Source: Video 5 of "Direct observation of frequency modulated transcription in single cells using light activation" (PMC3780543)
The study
The authors use single-molecule imaging of RNA in fixed and living human U2-OS cells to study how a steroid ligand controls transcription of one reporter gene. The cells carry a chimeric ecdysone receptor and a lentivirus-integrated reporter gene that responds to the steroid ponasterone A.

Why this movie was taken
It follows the reporter in a living cell kept in 50 µM ponasterone A; recordings at each dose were made at steady state, about 24 h after adding the steroid. No light activation is described for this movie. Green is MS2-YFP, a coat protein made constitutively and sent to the nucleus; it binds MS2 stem loops in the reporter RNA, so nascent RNA gathered at the gene can appear as a bright nuclear spot. The cell was segmented and re-cropped to keep its nucleus centred, so movement across the dish is removed. Single panel; each frame is a maximum projection of 18 z-steps 0.5 µm apart, every 15 min, with the clock running 0 to 855 min. The 0 min frame is black. Scale bar 4 µm. The paper does not explain the cyan square.

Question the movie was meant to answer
Is a transcription site visible in this nucleus, and how does its signal behave over time?

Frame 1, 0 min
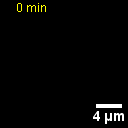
This human U2-OS cell carries a reporter gene controlled by a foreign steroid switch. Ponasterone A, an insect-type hormone, binds the chimeric ecdysone receptor, and the loaded receptor activates the reporter's promoter. In related systems such receptors act as a dimer with RXR and recruit coactivators that help RNA polymerase II start transcription. As each polymerase moves along the gene, the MS2 stem loops in its RNA fold and bind MS2-YFP. Several nascent RNAs held at one locus should therefore stand out as a spot against the unbound coat protein filling the nucleus. The spot dims as finished transcripts leave and no new ones replace them, so its brightness reports roughly how much RNA is at the gene.

The steroid has been present for about a day, so the movie probes steady-state behaviour rather than first induction. It asks whether this gene fires continuously or switches between active and silent periods, though 15-min sampling could miss or merge brief events.

The gene's present state is unknown. The frame is blank, lacking even the diffuse nuclear MS2-YFP expected in a cell with a silent reporter, so it contains no usable image and cannot be read as transcription being off.

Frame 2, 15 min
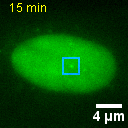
The reporter gene is probably being transcribed at a low level. A small focus of MS2-YFP, about half a micrometre across, stands slightly above the diffuse coat protein near the middle of the nucleus, as expected if a few nascent RNAs are held at the locus. Most MS2-YFP remains unbound and spread through the nucleoplasm; the cytoplasm is dim because the protein is directed into the nucleus.

The focus is only modestly brighter than its surroundings, so one frame cannot separate a weakly active gene from a released transcript caught in passing. Fainter specks elsewhere in the nucleus and just outside it could be single reporter RNAs, but are close to noise. The square encloses the focus and presumably marks the candidate site. A gene should stay in roughly the same nuclear position, whereas a free RNA would wander off within seconds to minutes.

With the first frame blank, this is the first readable state, so when the gene became active is unknown.

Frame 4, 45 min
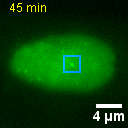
The gene is probably the source of the focus, because MS2-YFP gathers again at 45 min within about 0.3 µm of where it was at 15 min. A freely diffusing RNA would be unlikely to return there, so this supports a fixed transcription site over the passing-transcript alternative, without proving it. The other faint nuclear specks lie in different places from before, as expected of released single RNAs, though some may be noise.

At 30 min the focus is lost in the nucleoplasmic grain. The unbound coat protein was barely brighter then, once the changing display scale is allowed for, so it could not have hidden a site of the 15 or 45 min strength. Nascent RNAs were probably released without replacement before new polymerases started, and 15 min is long enough for that in other reporter genes; one or two RNAs could still have gone unseen. At 45 min the focus is somewhat stronger than at 15 min but still weak, so the gene seems to carry only a little RNA despite the continuous steroid.

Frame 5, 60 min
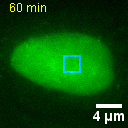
The reporter gene has probably lost most or all of its nascent RNA. The MS2-YFP focus at the candidate site at 45 min is gone at 60 min, and no comparable focus stands out elsewhere in the nuclear interior. If that focus was the gene, its polymerases probably finished and released their transcripts, and few or none started behind them, even with the steroid still present. On-off firing is one explanation; sparse, random initiation at a weak gene would look much the same.

The nucleus looks brighter only because the display is rescaled when the bright spot goes: in the companion recording of this same nucleus, shown without that rescaling, the unbound MS2-YFP is unchanged from 45 to 60 min. The lost focus therefore reports lost RNA, not masking. The nucleus has changed outline, broadening at one end, so the locus may have shifted too. A speck at the nuclear rim and another outside could be released RNAs, or noise.

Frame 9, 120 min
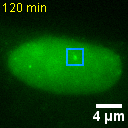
The reporter gene has probably resumed firing and now holds more nascent RNA than at any point so far. No clear focus rises at the candidate site at 75 or 90 min; a weak one appears at 105 min, no stronger than several other nuclear specks, and by 120 min it is about twice as bright and slightly elongated. This growth suggests that polymerases are starting faster than finished transcripts leave. With steroid continuously present, the rise probably reflects a stochastic switch of the promoter into a permissive state rather than new hormone input.

The level of unbound MS2-YFP is nearly constant from 60 to 120 min; the apparent dimming is the display adjusting to the brighter focus, so the reappearance is not unmasking. Specks scattered through the nucleus at 105 min are probably released single RNAs. One compact speck toward the opposite end of the nucleus at 120 min approaches the focus in brightness and could be a released RNA or another active site. The site has shifted about 1 µm toward the nuclear edge, plausibly as the nucleus elongated, although continuity through the dark gap is inferred.

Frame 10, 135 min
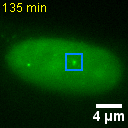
The reporter gene is accumulating nascent RNA, so this active period is strengthening rather than merely lasting. Its MS2-YFP focus grows by roughly a half in peak brightness from 120 to 135 min while the unbound coat protein stays at nearly the same level; the darker-looking nucleus only reflects the display adjusting to brighter spots. Polymerases are probably still starting faster than finished transcripts leave. The focus remains slightly elongated, perhaps from RNA trailing off the locus or from two sister copies of the gene.

The compact speck toward the opposite nuclear end also persists and brightens along with the focus, almost matching its peak though it is narrower. It stays about 7 µm away while the nucleus tilts slightly, and the two shift in opposite directions, as points anchored in a rotating nucleus would. It is several times brighter than the other nuclear specks, which argues against a single released RNA: it may be a second active integration, several trapped RNAs or a stable MS2-YFP aggregate. Its persistence means a fixed position alone cannot prove which spot is the gene.

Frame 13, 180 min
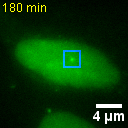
The reporter gene reaches the peak of this active period at 150 min and then runs down. Its MS2-YFP focus grows further to 150 min, so new polymerases were still outpacing departing transcripts, and then weakens at 165 and again at 180 min, as expected if RNAs leave faster than new ones start. By 180 min it is rounder and its peak is down to about 60% of that at 150 min. The focus has now been present from 105 to 180 min despite the earlier gaps, which fits a long active period better than isolated single initiations.

The nuclear outline shrinks by about a fifth over these 30 min and the unbound coat protein in it becomes about a fifth brighter, as expected when a nucleus becomes narrower and thicker. That lowers contrast, but the focus falls even after this background is subtracted, so the loss of RNA is probably real.

Scattered nuclear specks at 150 min are probably released RNAs. The compact speck toward the opposite end stays bright at 150 min, is much weaker at 165 and is not clear at 180. Its decline alongside the focus weakens the stable-aggregate reading and fits a second site shutting off or trapped RNAs dispersing.

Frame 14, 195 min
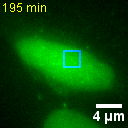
The reporter gene has probably emptied of nascent RNA, completing the run-down under way by 180 min. The compact MS2-YFP focus is gone at 195 min, leaving only nucleoplasmic graininess at the site and no comparable spot elsewhere in the nuclear interior. The last polymerases probably finished and released their transcripts with few or none starting behind them. Because ponasterone A is still present, the likelier cause is the promoter falling back into a non-permissive state, not loss of hormone. If so, the active period was seen for at least 75 min, from 105 to 180 min.

The nucleus and its neighbour look brighter because the display rescales once the focus is gone; the level of unbound MS2-YFP is nearly the same as at 180 min, so it cannot have hidden a site of that strength. One or two remaining RNAs would still go unseen. The nucleus keeps narrowing and its edges blur. Faint specks around the nucleus may be exported RNAs, but none can be traced to the site.

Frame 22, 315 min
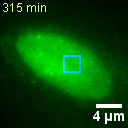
The reporter gene probably stays silent or nearly so until about 255 min, fires weakly, then loses most of its nascent RNA again by 315 min. No MS2-YFP focus rises at the candidate site from 210 to 255 min; a barely detectable one appears at 270 min and clearer but still weak ones at 285 and 300 min, at about a quarter to a third of the 150 min peak. The square moves onto each of these, as it did onto earlier foci. Three time points in a row make a passing RNA less likely and look like a weak episode of initiation lasting at least 15 min under unchanged steroid. The site shifts by about 1 µm between them as the nucleus turns and broadens, so after the long gap it remains uncertain that this is the same locus.

At 315 min the marked site is empty while several compact specks stand out near the nuclear edges, and another lies about 2 µm from the site. They are probably released RNAs, but the nearest could be the gene itself, displaced. The nucleus has also broadened and its unbound MS2-YFP dimmed since 255 min, probably because it flattened, which makes single RNAs easier to see.

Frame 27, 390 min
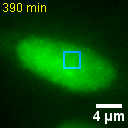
The reporter gene probably stays nearly silent from 330 to 360 min, fires weakly around 375 min, and has lost its focus again by 390 min. At 345 min a faint MS2-YFP spot, the most distinct in the nucleus, lies just under 1 µm from the marked site; it could be a few RNAs at a slightly displaced gene or a passing one. At 375 min a faint focus forms at the site, about a third of the 150 min peak, probably a few nascent RNAs from a short run of initiation. Because it appears at only one time point, a passing released RNA could look the same. A weaker speck then lies 6–7 µm away toward the opposite nuclear end, close to where the second spot sat at 120–150 min. A broad bright patch about 2 µm from the site at 390 min is too diffuse to call a transcription site.

Most compact specks seen at 315 min are gone by 345 min. Released RNAs may have been exported or degraded, but the blurred nuclear edge at 345 min could also hide them, and by 390 min unbound MS2-YFP has brightened modestly in the narrowing nucleus. With steroid constant, the gene seems limited by infrequent promoter activation, though weak random initiation remains possible.

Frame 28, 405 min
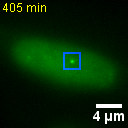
The reporter gene has probably fired a strong new burst. A compact, round MS2-YFP focus at the candidate site now stands roughly twofold above the nucleoplasm, where nothing was distinct at 390 min. Its peak is the brightest so far, and its total signal about matches the 150 min maximum, so the locus holds a similar load of RNA in a tighter spot. Within 15 min several polymerases probably started close together and loaded the locus with nascent RNA faster than it was released. Under constant steroid, this abrupt return favours stochastic promoter activation over steady, sparse initiation, although a single time point cannot show how long the burst will last.

The unbound MS2-YFP looks about half as bright only because the display adjusts to the intense focus; its real level is almost unchanged, as the equal fading of the neighbouring nucleus suggests. A much weaker speck lies near one nuclear end, 6–7 µm from the focus, close to the position within the nucleus that the second spot held at 120–150 min. Its return alongside the focus modestly supports a second active site, but a released RNA is still possible.

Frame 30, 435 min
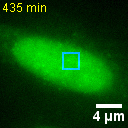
The reporter gene's strong burst runs down and ends. The MS2-YFP focus stays compact and almost in place at 420 min, still about 1.7 times the surrounding nucleoplasm, but its peak above background has already fallen by nearly half, so RNAs are probably leaving faster than new ones start. By 435 min only a faint smudge within the noise remains. The last polymerases probably finished and released their transcripts within 15 min with few or none following. This burst lasted at least 15 min but less than 45, shorter than the 105–180 min episode. With steroid still present, the promoter probably fell back to an inactive state. Faint specks near the nuclear ends at 420 min may be released RNAs.

The nucleus, surrounding cytoplasm and neighbouring cell all look brighter once the focus goes because the display follows the brightest spot. The underlying level of unbound MS2-YFP hardly changes, so masking does not explain the loss.

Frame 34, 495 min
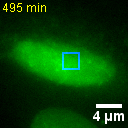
The reporter gene probably stays silent, or nearly so, for the hour after its strong burst. No MS2-YFP focus rises above the nucleoplasm at the candidate site from 435 to 495 min, and nothing in the nucleus approaches the contrast seen at 405 to 420 min. A gap this long under constant steroid, following a burst of under 45 min, fits a promoter that spends more time inactive than active, though one or two nascent RNAs would go unseen.

Several compact specks appear at 450 min along the nuclear edges and in the interior, and most are gone by 465 min. They may be RNAs released by the burst and since exported, degraded or moved. However, the neighbouring nucleus also shows specks at 450 min, so sharper focus may simply have revealed them. A weak speck about 3 µm from the site at 495 min is probably another free RNA; a displaced gene starting to fire cannot be excluded from one time point.

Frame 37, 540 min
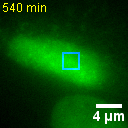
The reporter gene probably stays silent, or nearly so, extending the quiet period to at least 105 min since 435 min. No MS2-YFP focus with the compact contrast of the 405–420 min burst appears at the candidate site from 495 to 540 min. Steroid is still present, so the gene is probably waiting for another rare promoter activation, although a few nascent RNAs or a brief firing between time points would be missed. The speck about 3 µm from the site at 495 min does not persist, which favours a passing RNA over a displaced gene starting to fire.

By 540 min the nucleus is narrower with blurred edges, and unbound MS2-YFP is brightest in broad patches along its middle and toward one end. These are too diffuse for a transcription site and probably reflect a thicker or tilted nucleus. The neighbouring nucleus has also come closer, showing that the cells are moving relative to each other, which may contribute to the shape change.

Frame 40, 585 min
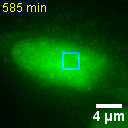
The reporter gene probably stays silent, or nearly so, stretching the quiet period to at least 150 min since 435 min, the longest yet. From 540 to 585 min MS2-YFP forms only broad patches and fine grain at the candidate site, with nothing like the compact focus of the 405–420 min burst. With steroid still present, a silence this long fits a slow step in reactivating the promoter, perhaps receptor or coactivator assembly or chromatin opening, which this movie cannot distinguish. One or two nascent RNAs, or firing between time points, would still go unseen.

A faint speck at the nuclear rim at 585 min may be a single RNA near export, but cannot be tied to recent firing. The nucleus broadens modestly while the neighbouring one moves away. That is compatible with crowding having narrowed it at 540 min, though the cell's own movement could do the same, and neither has an evident link to the gene's silence.

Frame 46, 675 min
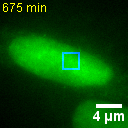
The reporter gene probably stays silent, or nearly so, through this interval, so the quiet period since 435 min now reaches about 240 min. MS2-YFP gathers into no compact focus like that of the 405–420 min burst. A slight brightening at the candidate site at 675 min could be one or a few nascent RNAs, but a similar patch lies about 5 µm away, so it is not yet evidence of renewed firing. With steroid constant, waits this much longer than the bursts fit rare promoter activation, although weak initiation or firing between time points would be missed.

The nucleus loses its angular end between 600 and 615 min and becomes a smoother, longer ellipse by 645 min, probably because cytoskeletal forces on it changed as the cell moved. The neighbouring nucleus draws closer by 675 min, but nothing links either change to transcription.

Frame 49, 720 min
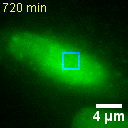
The reporter gene probably stays silent, or fires only weakly, so no new burst interrupts the quiet period, now about 285 min since 435 min. The slight MS2-YFP brightening at the candidate site persists as a faint, patchy signal at 690 min. However, a similar patch lies 1–2 µm away, and by 705–720 min the site is as smooth as the surrounding nucleoplasm. One or a few nascent RNAs may have been made and released, but ordinary nuclear grain explains it as well. The steroid-bound receptor is presumably still available, so the slow step probably lies at the promoter.

The nucleus tapers at its end farther from the neighbouring cell, where unbound MS2-YFP dims while staying bright through the middle and opposite end. That end has probably thinned or tilted as the cell changed shape, since a freely diffusing protein should not become depleted there by itself. Faint specks near its edges at 705 and 720 min may be single RNAs made easier to see by the lower background, and are not evidence of fresh firing.

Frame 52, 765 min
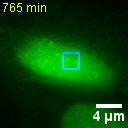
The reporter gene probably stays silent or nearly so, extending the quiet period to about 330 min since 435 min. From 735 to 765 min MS2-YFP forms only fine grain at the candidate site, without the compact focus of the 405–420 min burst.

Small specks do sharpen elsewhere: two near the nuclear end farther from the neighbouring cell at 750 min, then several in that half of the nucleus at 765 min, in a different arrangement. They are probably single reporter RNAs, which could mean that the gene fired weakly between time points. However, the nuclear edge is also sharper at 750 min, so better focus may have revealed RNAs already there. The brightest, about 2 µm from the site at 765 min, could instead be the gene, displaced and starting to fire.

The tapered end broadens and regains unbound MS2-YFP by 750 min, and the opposite end is the dimmer one by 765 min. This reversal supports changing nuclear thickness or tilt over local depletion of coat protein.

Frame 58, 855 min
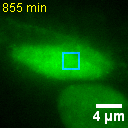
The reporter gene makes no clear burst before the movie ends, leaving about 420 min since 435 min without one. No compact MS2-YFP focus like that of 405–420 min forms at the candidate site. The speck about 2 µm away at 765 min is gone at 780 min, which favours a passing RNA over a displaced gene starting to fire. Several specks 3–5 µm from the site at 825 min also fail to persist in place, so they are probably free RNAs, perhaps from weak or unsampled firing.

Under constant steroid, two clear active periods and a few doubtful weak ones, then this long wait, fit infrequent promoter activation. The smaller nucleus now concentrates its unbound MS2-YFP to well over one and a half times the starting brightness. A focus as strong as that at 150 or 405 min would still stand out, but one as weak as at 15 or 45 min would not, so only strong firing can be excluded. The silence has no observed end, so its length is only a minimum, and a deeper inactive state or imaging stress cannot be excluded.

The neighbouring nucleus closes to about 1 µm by 855 min as the facing nuclear edge flattens, perhaps from crowding, with no evident link to transcription.

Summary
Ponasterone A binds the chimeric ecdysone receptor, which activates the reporter's promoter. MS2-YFP binds stem loops in the nascent RNA, so a compact focus reports RNA held at the gene. The blank 0 min frame gives no information. Weak foci appear at 15 and 45 min. A sustained active period follows from 105 to 180 min: the focus grows to a peak at 150 min, declines at 165 and 180, and is gone by 195 min. Weak foci at 270 (barely detectable), 285 and 300 min, and at 375 min, may be brief firing or, for the single one, a passing RNA. The brightest focus appears between 390 and 405 min, nearly halves by 420 and is lost by 435 min. No clear focus returns by 855 min. Because steroid is present throughout, infrequent promoter activation probably limits transcription, with polymerases starting in groups and the locus emptying as RNAs leave.

Most abrupt brightening and dimming of the nucleus comes from display rescaling to the brightest spot. A companion recording of the same two cells (Video 4, clock one frame ahead) lacks this rescaling, and there the unbound MS2-YFP changes little as foci come and go. It does rise slowly, mainly as the nucleus narrows and thickens. The nucleus also tapers and turns, and a neighbouring nucleus approaches. These changes have no demonstrated link to transcription.

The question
The movie answers largely yes. A probable transcription site is visible, most clearly at 120–180 min and 405–420 min, and its signal is intermittent. It is absent at 195 and 390 min, and from 435 to 855 min no strong compact focus stands out. Two active periods of different length, then at least 420 min without a clear burst, favour bursting over steady firing. The square re-centres on each detected focus, including the weak ones, and otherwise holds its last position: after 420 min it never moves again, off the nuclear centre. It therefore behaves like a spot tracker, but during long silences it need not mark the turning locus exactly. The identity of the locus is inferred, since a comparable spot coexists at 120–150 min. Late in the movie the brighter nucleoplasm would hide foci as weak as those at 15–45 min. Weak transcription, firing between samples and burst frequency cannot be settled from one cell. Other recordings at the same dose differ widely: one cell gives a single pulse, visible for about 75 min (Video 1), and another is on for most of the recording (Video 2).

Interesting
1. A second compact spot lies about 7 µm from the focus at 120–150 min. It rises with the focus, fades from 165 min, and weaker specks reappear near the same place in the nucleus at 375 and 405 min. It is several times brighter than ordinary nuclear specks. This favours a second integration or gene copy over a stable aggregate or single trapped RNA, but only modestly, because weak specks could recur there by chance. In estrogen-responsive cells, two alleles in one nucleus burst independently [PMC5825209], so the shared timing here would need explaining. DNA FISH for the reporter combined with RNA FISH, or a DNA tag on the locus, would distinguish these.

2. The focus is slightly elongated at 120–165 min but round and tighter at 405–420 min, although its total signal at 405 min is similar to that at 150 min. Two sister copies, or RNA trailing from the gene, might explain the difference; this is tentative because the focus is near the resolution limit. Faster imaging with a cell-cycle reporter and a tagged locus could test it.

3. The final silence far outlasts both active periods. It may be a chance long wait, a deeper inactive promoter state or imaging stress. The absence of a strong burst is fairly secure, but its cause is not. Waiting times from many cells at different steroid doses and imaging exposures would test these, with steroid re-addition checking for ligand loss.

